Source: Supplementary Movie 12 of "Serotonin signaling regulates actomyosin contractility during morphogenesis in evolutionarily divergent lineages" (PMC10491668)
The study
The authors change the levels of serotonin receptors, including the G protein-coupled receptor 5HT2A, in Drosophila embryos and examine the ectoderm during germ-band (axis) extension, when the tissue narrows dorso-ventrally and lengthens antero-posteriorly. They also study chick embryos.

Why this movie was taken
To follow Rho1 activity over time when 5HT2A is overexpressed. Top panel: control embryo. Bottom panel: embryo overexpressing wild-type 5HT2A (5HT2A++, UAS-5HT2A driven by 67GAL4). Both express ANI-RBD::mEGFP (labelled ANI-RBD::eGFP; grey), a biosensor made from the Rho1-binding part of anillin; brighter signal reports more active, GTP-bound Rho1. Live spinning-disk imaging, 100x; each frame is a maximum projection of the 10 most apical planes, 0.5 µm apart. One frame per minute, 27 frames; the printed clock (hr:min) runs from -00:06 to 00:20. What time zero marks is not stated for this movie. Scale bar 10 µm. In the paper, vertical junctions are DV-oriented and transverse ones AP-oriented; axes are not printed on the frames.

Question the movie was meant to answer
Does overexpressing 5HT2A change the level or distribution of active Rho1 in ectoderm cells over time, compared with control?

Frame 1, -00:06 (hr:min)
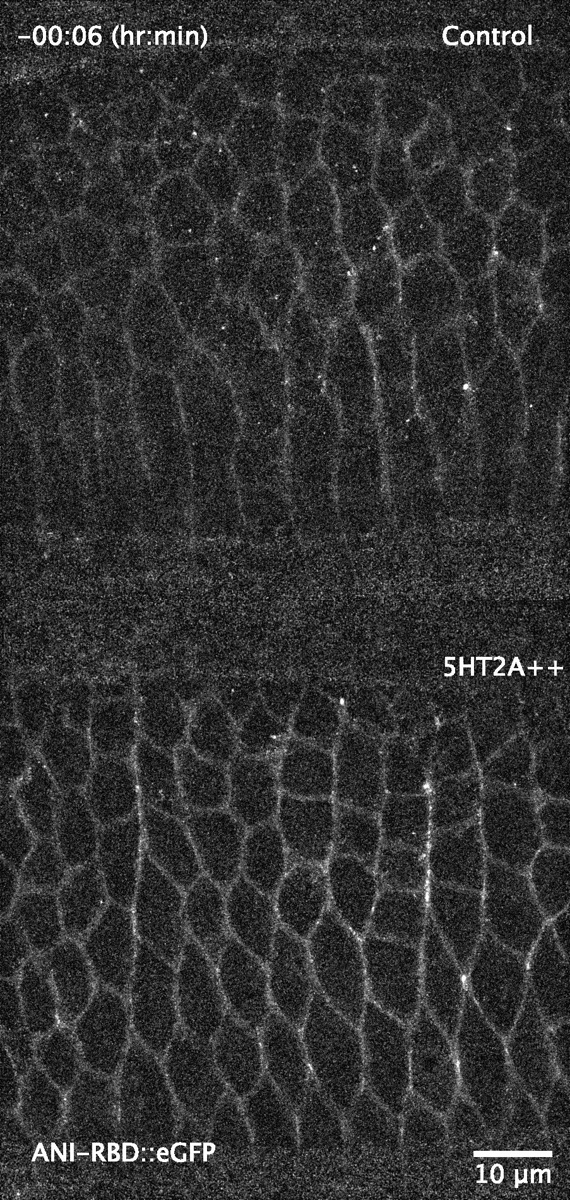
The ectoderm is a single-layered epithelium whose cells are joined near their apices by adherens junctions. In work on the fly germ band, G protein signalling through Rho guanine-nucleotide exchange factors loads Rho1 with GTP. Rho1-GTP then activates Rok and thereby myosin II, both across the medial apical cortex and at junctions. Enrichment at vertical junctions shrinks them, so cells intercalate and the tissue lengthens. The experiment asks whether extra 5HT2A, a serotonin GPCR, feeds more activity into this pathway, and where in the cell.

At this first time point the cells still form a coherent sheet, and active Rho1 already differs between the embryos. In the control, the Rho1 sensor only faintly outlines cells, somewhat more clearly along junctions running along the presumed DV axis. Many of its cells are stretched along that axis, probably pulled by the invaginating mesoderm. In the 5HT2A++ embryo, aligned vertical junctions form bright, cable-like lines across several cells, while transverse junctions stay dimmer. Its vertical junctions are about 1.5 times and its transverse ones about 1.4 times brighter than control, so the level differs more than the vertical bias. Medial signal is low in both. This fits receptor-boosted junctional Rho1 activity before intercalation is evident, but one embryo per condition cannot exclude differences in sensor expression, stage or focal depth.

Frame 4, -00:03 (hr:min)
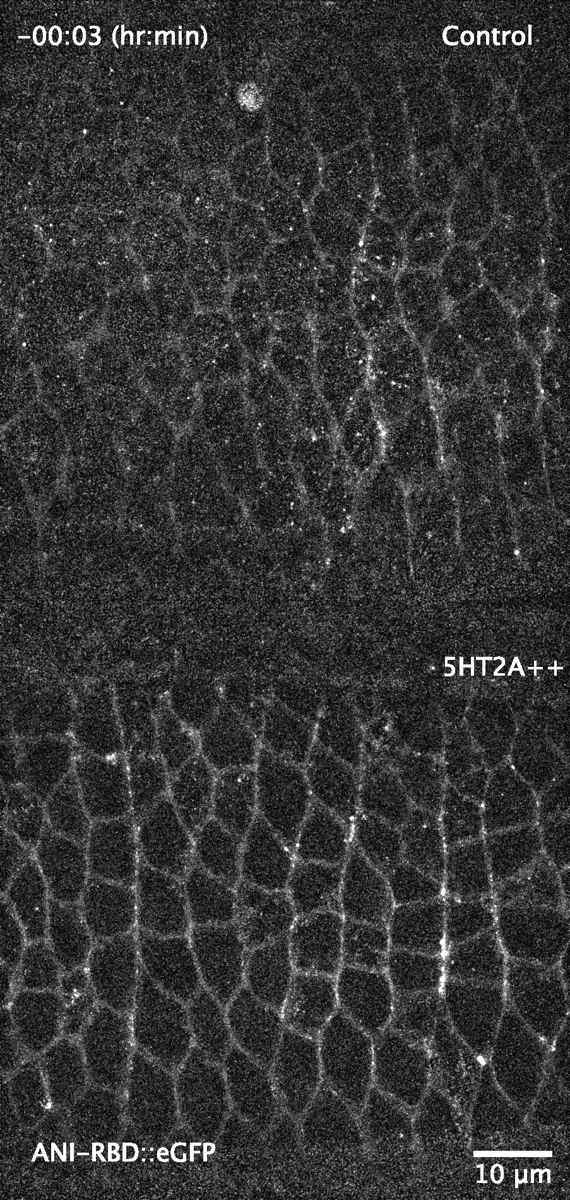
Active Rho1 is building up further on selected vertical junctions in the 5HT2A++ embryo. One multicellular cable, already bright, concentrates the sensor into intense stretches and spots over these three minutes, while the transverse junctions meeting it stay dim. Extra receptor therefore seems to reinforce existing polarity at this site rather than load Rho1 evenly around each cell. A few cells also show granular medial sensor that appears or shifts within a minute, consistent with the short medial Rho1 pulses known from this tissue.

Both sheets slide along the presumed DV axis, fast at first and then slowing: about 12 to 16 µm in 5HT2A++ and 16 to 20 µm in the control, probably as pull from the invaginating mesoderm wanes. Such a pull is known to move and stretch the ectoderm ventrally (PMC11081494). The 5HT2A++ cells meanwhile begin to shorten along DV and spread along AP. Neighbours move together, and no completed intercalation is clear.

The control also begins to activate Rho1: puncta appear apically and one run of vertical junctions brightens, but more weakly and locally. Its other cells fade into haze, probably from a focal shift, so this weakness should be read cautiously.

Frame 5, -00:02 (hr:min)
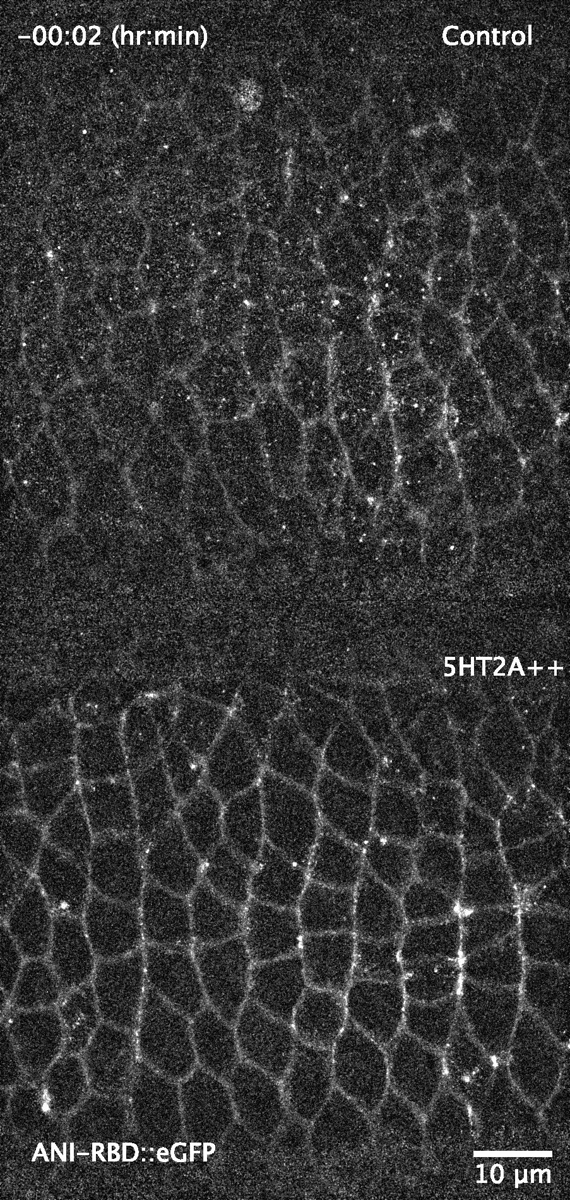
In the 5HT2A++ embryo, active Rho1 persists along the strongest vertical cable while turning over elsewhere within a minute. The cable's intense stretch remains, and sensor at one of its vertices swells and spills a short way onto the adjoining transverse junction. New foci appear on nearby vertical junctions, while another bright vertical stretch shrinks to a small spot and a granular medial patch fades. This suggests that Rho1 loading is pulsatile, with the cable as a favoured site where activation is repeatedly renewed.

The sheet is lengthening: successive cables shift along the AP axis by increasing amounts, up to about 2 µm, so the columns spread apart by roughly 3% in this minute while the tissue narrows by 4% along DV. The control field spreads by a similar amount. Neighbours are retained, so this is cell stretching rather than intercalation.

The control shows more apical puncta and several moderately enriched vertical junctions, so it too carries a vertical bias. Its outlines are partly clearer, making focus a likely contributor to its earlier haze, but its cables remain weaker.

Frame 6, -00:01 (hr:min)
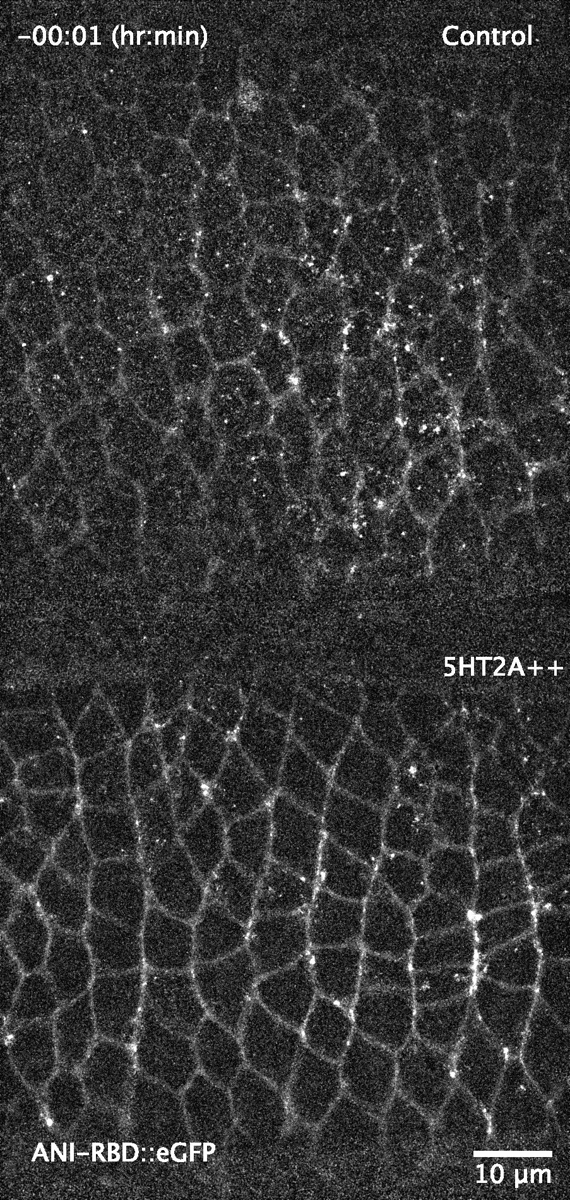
The control embryo is now loading Rho1 strongly, mainly as medial-apical foci. Puncta multiply and cluster over the apices of one group of cells within a minute, and several of its vertical junctions gain short, intense spots, while cells elsewhere stay sparse. Such patchiness fits cells pulsing at different times. Clearer outlines mean better focus may add to the rise, but it would not readily explain local clusters.

In the 5HT2A++ embryo, Rho1 activity stays mostly junctional. The strongest cable keeps its intense stretch and bright vertex, and a vertical stretch two cables away brightens along about one cell's height. Medial foci persist beside the strong cable and new ones appear across it, perhaps feeding the junction. So the contrast looks increasingly like one of distribution, not simply amount.

The 5HT2A++ columns keep spreading along AP, by about 1 to 2 µm, with neighbours retained. The loaded stretch is shortening: beside two stacked cells it has gone from nearly 12 µm at -00:03 to about 10 and now 9 µm. The opposite, less loaded side of the same two cells shortens just as much, so the pair flattens along DV as a whole, and Rho1 on the cable cannot be singled out as the cause.

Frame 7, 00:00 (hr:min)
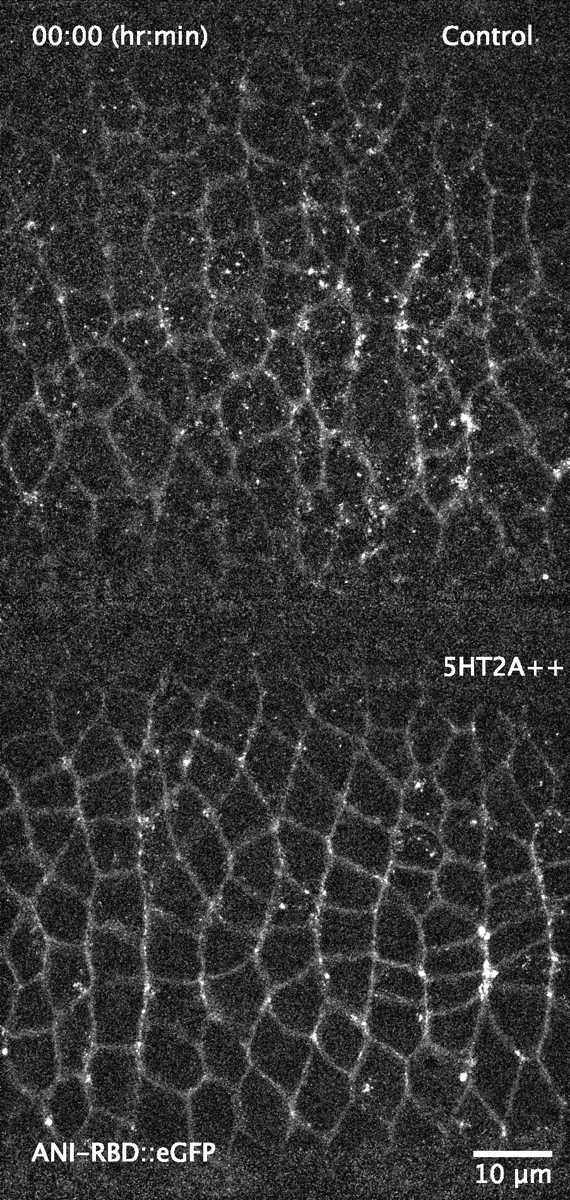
In the 5HT2A++ embryo, the most heavily Rho1-loaded junction stretch keeps shortening. Along the strong cable, the vertices bounding two stacked cells draw about 1 µm closer, to roughly 8 µm. The opposite side of these cells also shortens, by a little over half as much, so the cells flatten along DV as a whole, with slightly more loss on the loaded side. Over three minutes the pair has lost about a third of its DV height, against about 15% for the tissue. The sensor also condenses from a line into clumps, one spilling onto a transverse junction. This fits Rho1-driven actomyosin contraction added to tissue-wide convergence, though myosin is not visible and the similar shortening of the less loaded side points to whole-cell deformation.

Elsewhere, activity turns over: the stretch that brightened two cables away dims, medial foci beside the strong cable fade, and others appear in nearby cells. The columns still spread slightly along AP, with neighbours retained.

In the control, the densest medial cluster thins while adjacent vertical junctions gain bright clumps. Foci may flow to junctions, or junctional Rho1 may be activated separately. The contrast in distribution therefore narrows.

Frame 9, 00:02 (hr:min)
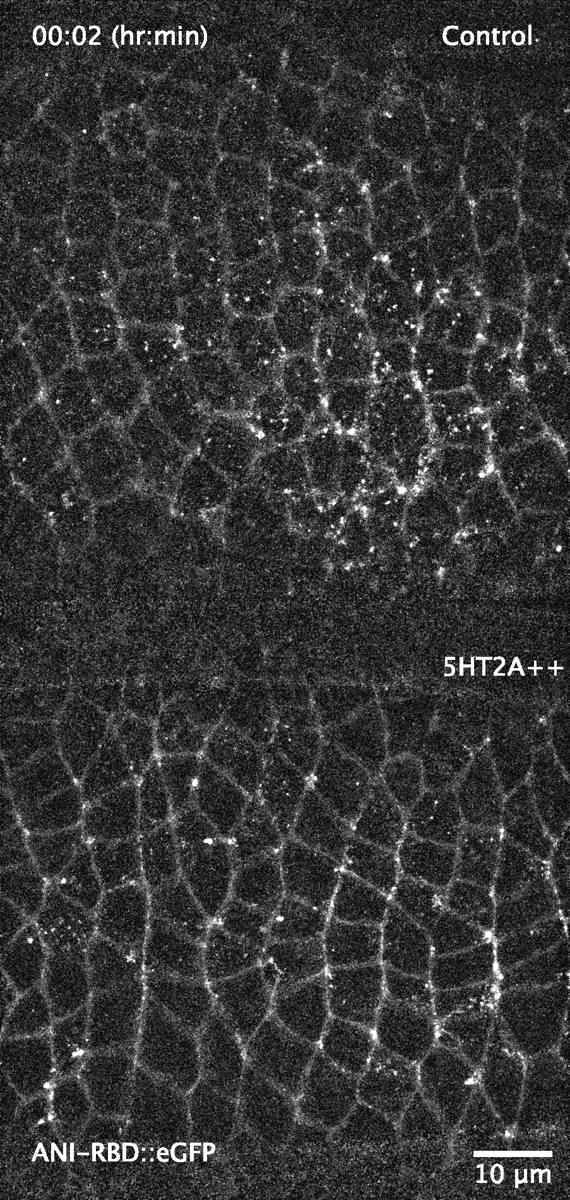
Control cells are raising Rho1 activity in two steps. Sensor first forms near-continuous bright stretches along several neighbouring vertical junctions. A minute later, medial-apical foci multiply in a cluster of cells beside them, crowding around one large apex, while some vertical junctions stay loaded. Junctional and medial activation therefore seem to be renewed together rather than one replacing the other, so the earlier suggestion of foci feeding junctions gains little support. Cells further away stay sparse, which fits local pulsing, although shifting focus may affect foci counts.

In the 5HT2A++ embryo, the strong cable stays loaded, and granular sensor now extends across the apex of an abutting cell, probably a medial pulse next to a persistent junctional pool. Foci also flare on a few transverse junctions and largely fade within a minute, so polarity is a bias, not exclusive. The loaded stretch does not clearly shorten further, so its contraction may have paused. No neighbour exchange is evident.

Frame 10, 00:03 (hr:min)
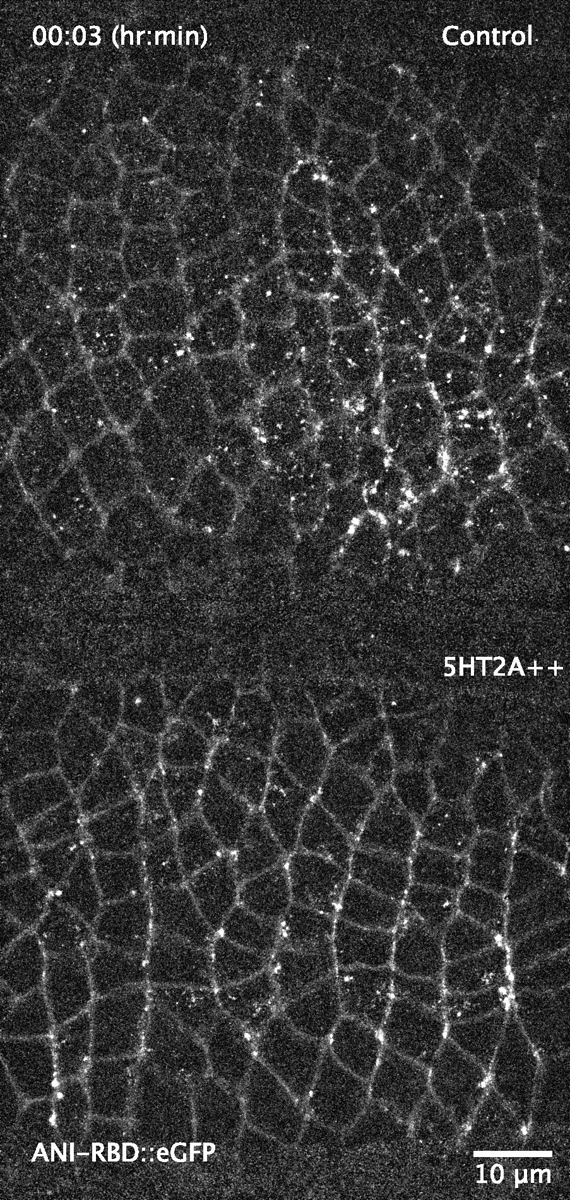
Control cells are gathering active Rho1 into fewer, larger clumps. In the large cell flagged a minute ago, the sensor that was granular along the lower part of one vertical junction now forms one dense stretch. In its neighbour, scattered medial foci give way to a short row beside a transverse junction, and a curved junction at the edge of the loaded group brightens strongly. Converging actomyosin flow could produce this, as could local renewal of Rho1-GTP as older foci expire; one-minute sampling cannot separate them. The curved and transverse sites show that control activation is not strictly polarized.

In the 5HT2A++ embryo, the granular medial patch abutting the strong cable largely disappears, while the cable remains heavily loaded. This again fits brief medial activity beside a persistent junctional pool. Other vertical cables stay evenly outlined, and the transverse flares have faded. Columns spread by up to about 1.5 µm along AP, with neighbours retained and no further clear shortening of the loaded stretch.

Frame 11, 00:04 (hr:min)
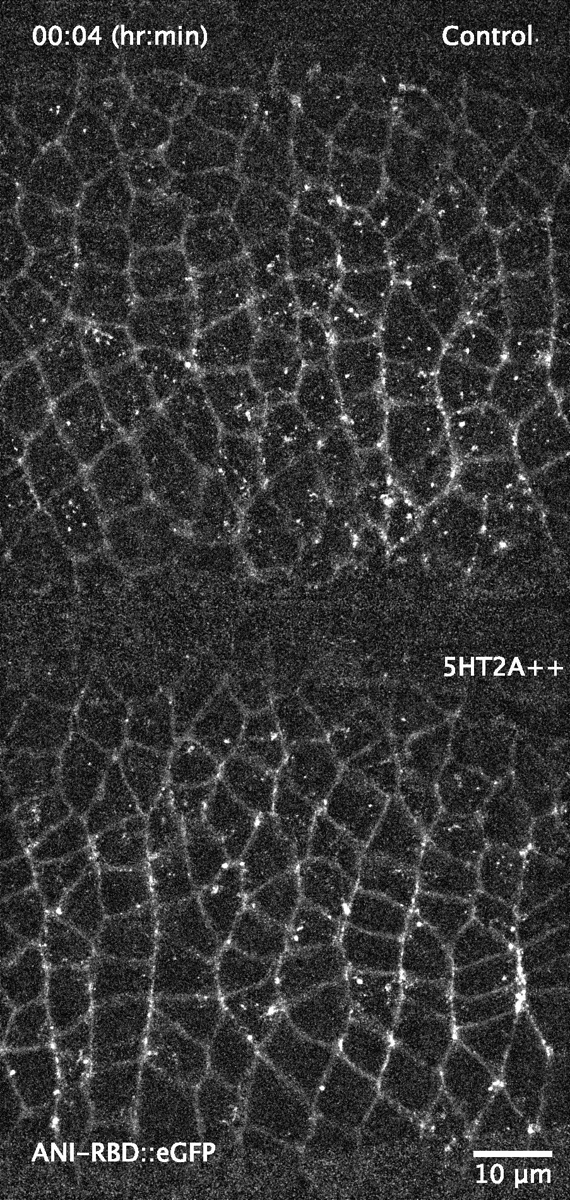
Active Rho1 in the control is coming out of its clumped state. The dense vertical stretch and the row of foci beside the transverse junction largely fade within a minute, and the curved junction loses its intense signal. Sensor now lies more evenly along several vertical junctions, which link into cable-like columns, with scattered puncta over the apices. Clump loss fits the end of a local pulse, with Rho1-GTP hydrolysed or the cortical clusters dispersing. The outlines are sharper, so a focal shift may contribute to both the smoother junctions and the altered foci. Since -00:06, control vertical junctions have brightened by nearly half, but transverse ones by more, so control cells have gained active Rho1 without becoming more polarized.

In the 5HT2A++ embryo, the strong cable stays loaded, and thin transverse junctions fan in toward its bright stretch, suggesting sustained tension there. Several other cables are slightly brighter, while medial foci remain sparse and local. The columns spread by about another 1 µm along AP, with no clear neighbour exchange, so elongation still looks like cell stretching.

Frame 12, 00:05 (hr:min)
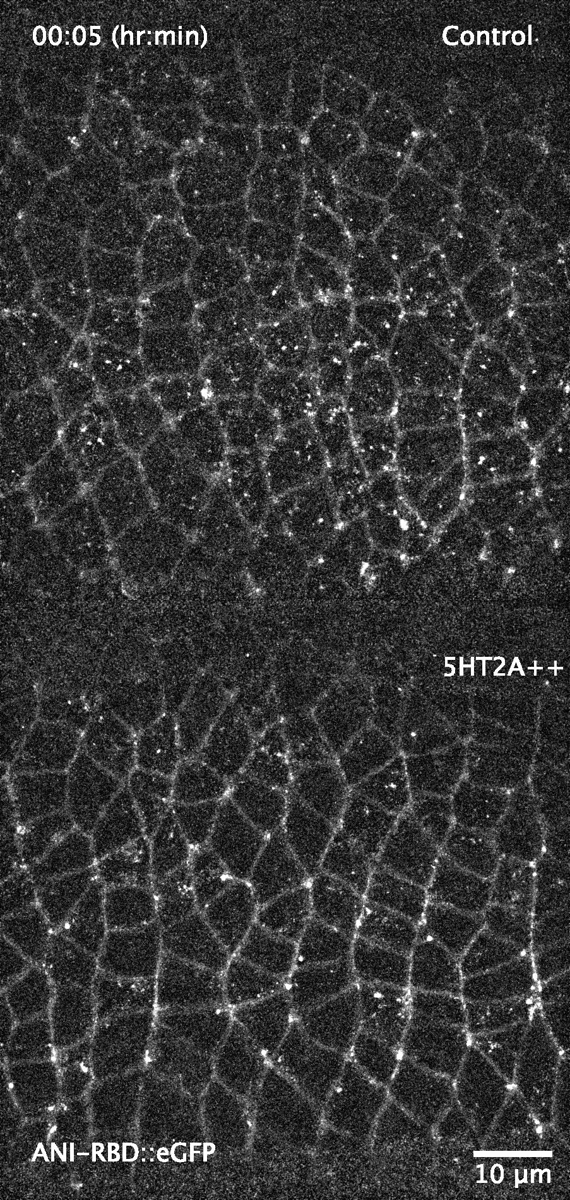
In the 5HT2A++ embryo, the most persistent Rho1 site is now partly unloading. The bright stretch of the strong cable goes from nearly continuous to a few separate clumps, some displaced slightly toward the abutting cell, while its vertices draw no closer. The junctional pool is therefore long-lived but not constant; as loading falls without clear shortening, contraction probably needs repeated pulses. Nearby, medial foci appear in the column of cells beside it. Two cables away, foci gather closer to a vertical junction whose own sensor thickens alongside them. Apical actomyosin flow could carry them there, but a shared burst of activation fits as well.

In the control, the smoother junctional phase gives way to renewed medial activity: puncta multiply in several cells, while many vertical junctions dim. A focal change may add to this, since the sheet also slides about 3 µm along DV.

Columns in 5HT2A++ spread a further 1 to 2 µm along AP, without clear neighbour exchange.

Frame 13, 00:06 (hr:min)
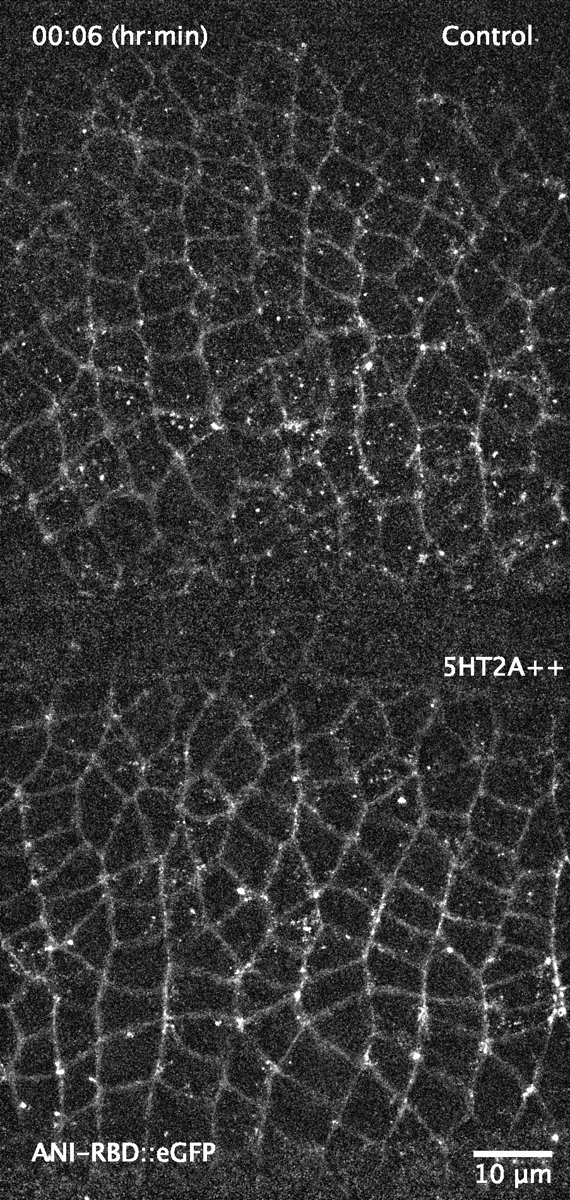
In the 5HT2A++ embryo, cells appear to be moving active Rho1 from their apices onto adjoining vertical junctions. Two columns in from the strong cable, the foci that had gathered beside a junction are gone, while that junction keeps a dense clump and its bounding vertices draw about 1 µm closer, more than in neighbouring cables. In the next column, medial foci also vanish as the adjacent vertical stretch brightens. This strengthens the idea that foci feed junctions, although medial decay alongside separate junctional loading would look similar. The modest shortening may still be reversible.

New medial pulses start elsewhere: foci appear abruptly against a junction further away and multiply beside the strong cable, which is clumpy again but partly leaving view. Columns spread another 1 to 2 µm along AP, with neighbours retained.

Control cells slide about 5 µm along DV. Some vertical junctions regain clumps, but foci also line up along a transverse edge, so Rho1 activation remains less strictly polarized there.

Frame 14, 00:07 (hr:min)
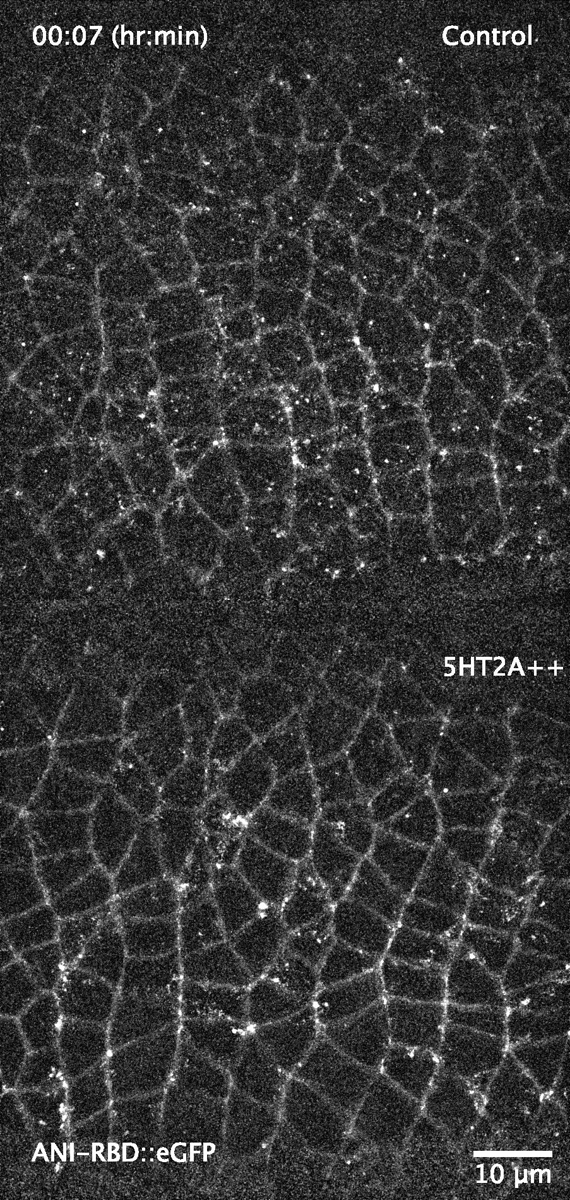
In the 5HT2A++ embryo, Rho1 activity is being redistributed across several columns as the strongest cable largely leaves view. In the column just inside it, medial foci beside a vertical cable vanish while that cable becomes more continuously loaded, as foci feeding the junction would predict. Two columns further in, however, a dense medial cluster thins to a few foci without its neighbouring junction brightening. Medial pulses can therefore simply decay, so the feeding idea is not general. New activity appears as a large cluster at a distant vertex, as granular patches over other apices, and as clumps along a curved transverse junction, showing again that the vertical bias is not exclusive. Columns spread by up to about 2 µm along AP, with no clear neighbour exchange.

In the control, one vertical junction gains a chain of intense clumps, while the row of foci along a transverse edge disperses. Several vertical junctions align as thin cables amid scattered medial puncta. Across the control tissue, vertical junctions are still only about 15 to 20% brighter than transverse ones, against about 30% in 5HT2A++, so this local chain does not amount to stronger polarity.

